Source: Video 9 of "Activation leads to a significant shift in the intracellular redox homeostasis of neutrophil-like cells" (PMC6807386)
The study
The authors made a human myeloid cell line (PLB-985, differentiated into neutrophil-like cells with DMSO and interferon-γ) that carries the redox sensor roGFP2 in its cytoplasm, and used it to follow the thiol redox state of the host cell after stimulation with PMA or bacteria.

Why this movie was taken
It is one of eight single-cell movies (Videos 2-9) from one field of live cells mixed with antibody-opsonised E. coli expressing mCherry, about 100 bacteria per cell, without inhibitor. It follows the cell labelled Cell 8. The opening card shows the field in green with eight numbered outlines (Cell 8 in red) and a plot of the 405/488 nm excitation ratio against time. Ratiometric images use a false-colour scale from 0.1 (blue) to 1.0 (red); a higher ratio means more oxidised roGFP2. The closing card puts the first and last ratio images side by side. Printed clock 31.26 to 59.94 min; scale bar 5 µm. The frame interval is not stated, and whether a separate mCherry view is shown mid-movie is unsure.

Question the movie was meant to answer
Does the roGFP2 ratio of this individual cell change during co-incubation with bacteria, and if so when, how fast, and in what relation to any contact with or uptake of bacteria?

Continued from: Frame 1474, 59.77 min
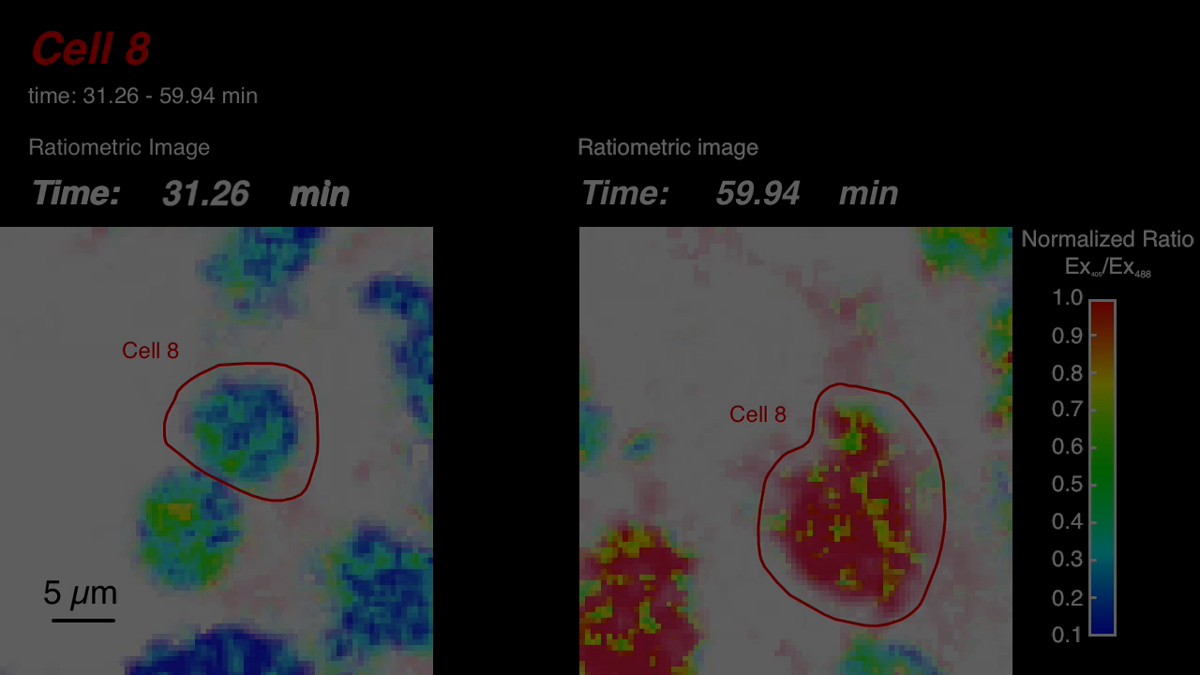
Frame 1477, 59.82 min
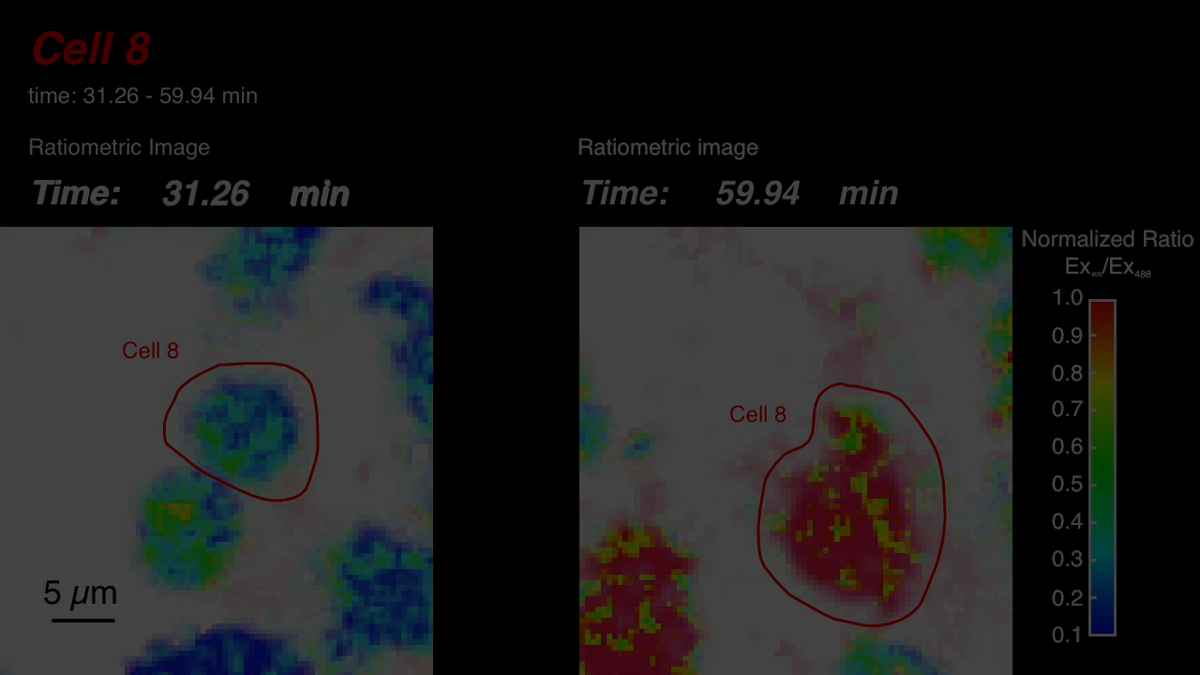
Cell 8 has not changed: both images are still fixed at 31.26 and 59.94 min, and the whole card, scale included, only darkens further. The fade therefore reports neither re-reduction nor loss of roGFP2, and it adds nothing about bacterial contact.

The movie's answer is unchanged. Cell 8's cytosol goes from largely reduced to nearly fully oxidised during co-incubation with bacteria, and no recovery is seen before the recording ends. Since the sensor is then close to its limit, whether oxidants were still arriving or the cell's NADPH- and glutathione-dependent reduction had failed remains open, as does whether uptake set off the change.

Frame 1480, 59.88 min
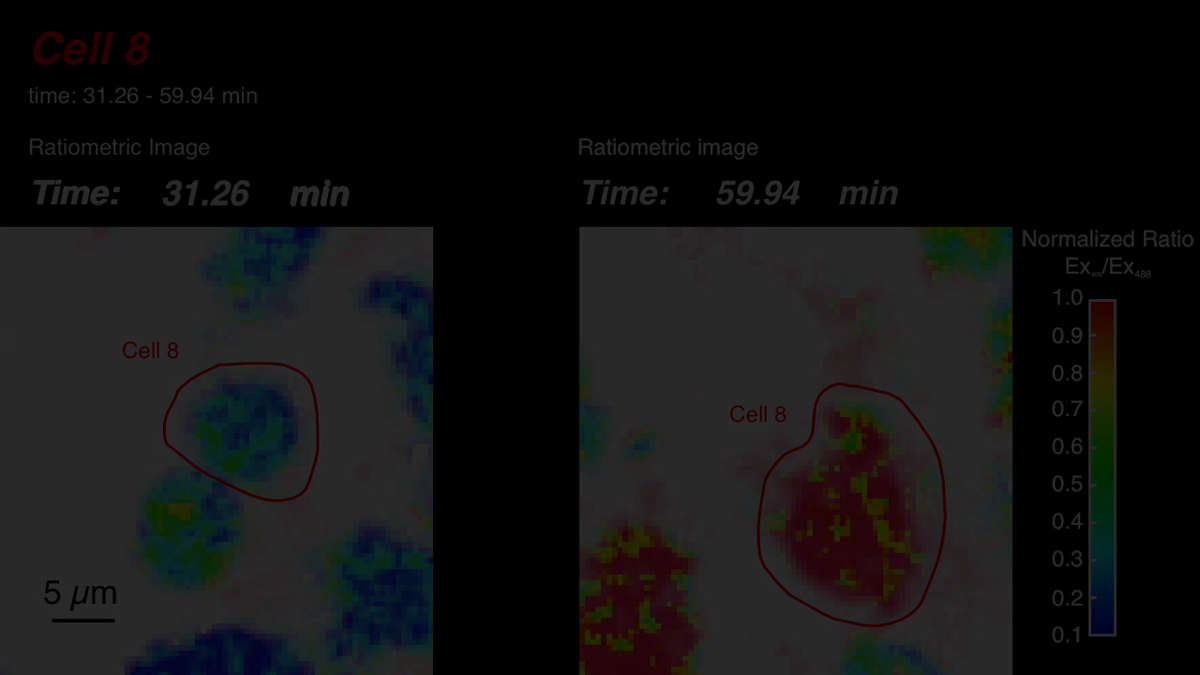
Cell 8 has not changed: the two images are still fixed at 31.26 and 59.94 min, and the closing card has only faded further. Its starting cytosol still reads mostly about 0.2-0.35 and its final cytosol about 0.95-1.0, so the darkening reports neither re-reduction nor loss of roGFP2.

Nothing here adds to the timing of oxidation or the evidence for bacterial contact. The movie shows Cell 8's cytosolic thiol balance shifting from largely reduced to nearly fully oxidised while bacteria are present. NOX2-derived oxidants remain the probable driver, and uptake the likely but unproven trigger.

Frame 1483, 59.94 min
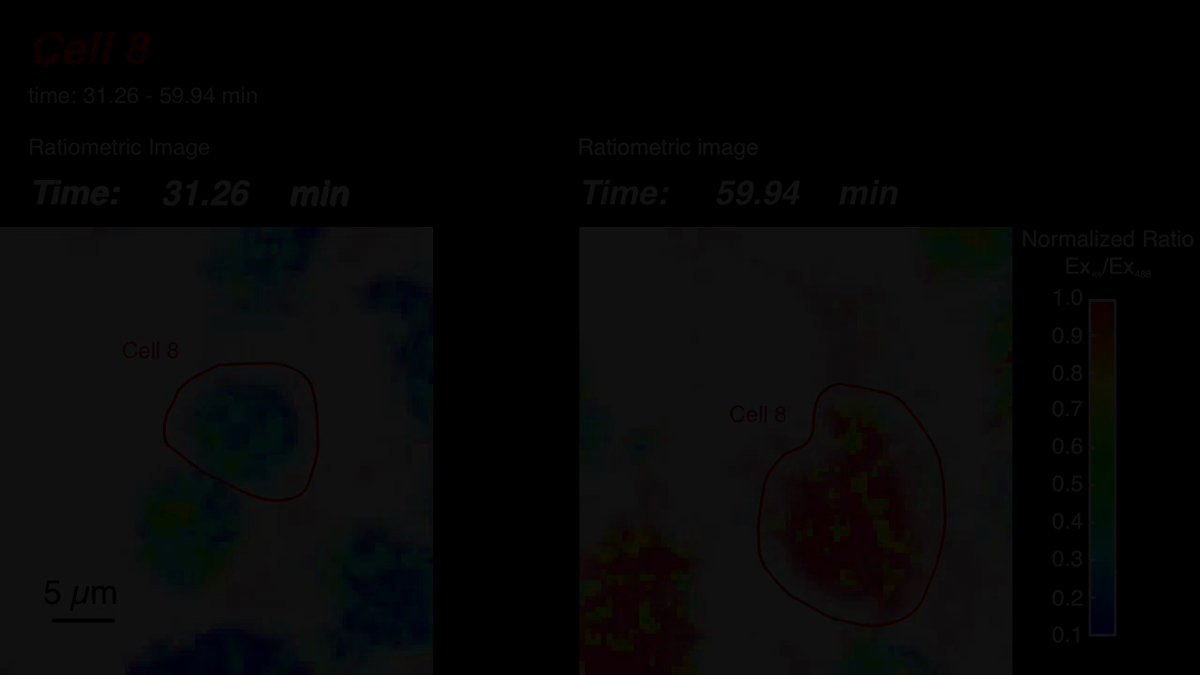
Cell 8 has not changed: the two images are still fixed at 31.26 and 59.94 min, and the closing card is almost black, so the dimming and coarser detail report neither re-reduction nor loss of roGFP2. The pair adds nothing on timing or bacterial contact.

The movie therefore ends with its answer intact. Cell 8's cytosol goes from largely reduced, about 0.2-0.35, to nearly fully oxidised, mostly about 0.95-1.0 in the final image. It rises from about 33 min, pauses near 0.5 at 36.5-39 min, rises fastest at about 39-41.5 min and levels off near 50 min, while the cell keeps moving and reshaping. Oxidant supply, probably from NOX2, has outrun glutathione- and NADPH-dependent reduction, and no lasting recovery is seen. Bacteria lie against or over the cell during the rise, but other cells with visible bacterial signal stay more reduced, so contact alone does not explain the response. Whether uptake triggered it remains unproven.

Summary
Cell 8 is a neutrophil-like cell whose cytosolic roGFP2 reports the balance between oxidant supply and thiol reduction. In this cell line, engulfed opsonised E. coli are oxidised within seconds, and this needs NOX2 (PMC5839695). Glutathione- and NADPH-dependent reduction opposes such oxidants in the host.

At 31.26 min the cytosol is largely reduced, about 0.27. It starts to oxidise at about 32-33 min, reaches 0.53-0.57 by 36.5 min, pauses or eases to 0.5 until about 39 min, then climbs fastest to 0.72 by 41.4 min. It slows, passes 0.83 at 44.4 min and levels off near 0.9-0.93 from about 50 min. No recovery is visible by 59.94 min, but the sensor is then nearly saturated, so continuing oxidant supply and failed reduction look alike.

The rise spans the whole cell, as expected for a freely mixing sensor. Cell 8 keeps moving and changing shape throughout and retains roGFP2, which argues against early lysis. Its 488 nm-excited signal falls about threefold; oxidation should lower it, but more reduced neighbours also dim, so bleaching probably contributes.

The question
Partly. The redox answer is clear: the ratio rises from about 0.27 to just above 0.9. The opening plot gives 0.035 per minute overall; the images show about 0.06 at 33-36.5 min and 0.09 at 39-41.5 min, with a pause between. The plot's dips near 42, 49 and 53 min are not seen as falls in Cell 8. If the plot runs about 2 min behind the printed clock, they match moments when its profile shrinks or loses focus beside less oxidised cells. The rise steepens within the first two minutes, but the trigger may be earlier: in the companion movie of Cell 7, the plot starts at a flat 0.22.

The relation to bacteria is unresolved. mCherry beside the cell allows contact from the first minutes. Clusters first lie clearly within its profile at 39.2-39.9 min, as the fastest phase begins but after oxidation started, and mCherry is strongest inside the profile after about 48 min. Without depth information uptake is unproven. With no inhibitor or bacteria-free comparison here, cause cannot be assigned.

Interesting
1. Cell 8 oxidises in steps rather than smoothly. Successive oxidant bursts, perhaps from separate phagosomes, or brief gains by reduction could do this. The pause is seen in both the plot and the images, though a changing optical section may exaggerate it; its cause is a guess. Confocal stacks with an outside-only bacterial stain, plus a NOX2 activity probe, would test it.

2. Bacterial load does not predict the state: at 38.76 min an upper neighbour overlies more mCherry than Cell 8, yet reads about 0.2, and at 59.94 min a cell only 2-3 µm away averages about 0.4. In the companion wide-field movie most cells turn oxidised by 65-75 min, so timing may be the main difference. Confidence is good for the contrast, moderate for the reason. Mixing NOX2-deficient sensor cells with active cells, with and without extracellular catalase, would measure spread.

3. Cell 8 still pushes out lobes after several minutes at the ceiling, including one toward mCherry at about 59 min. Its protrusive machinery, probably actin, may tolerate strong thiol oxidation. I am confident of the shape change, less so of directed reaching. Live actin imaging and tracking against ratio would test this.

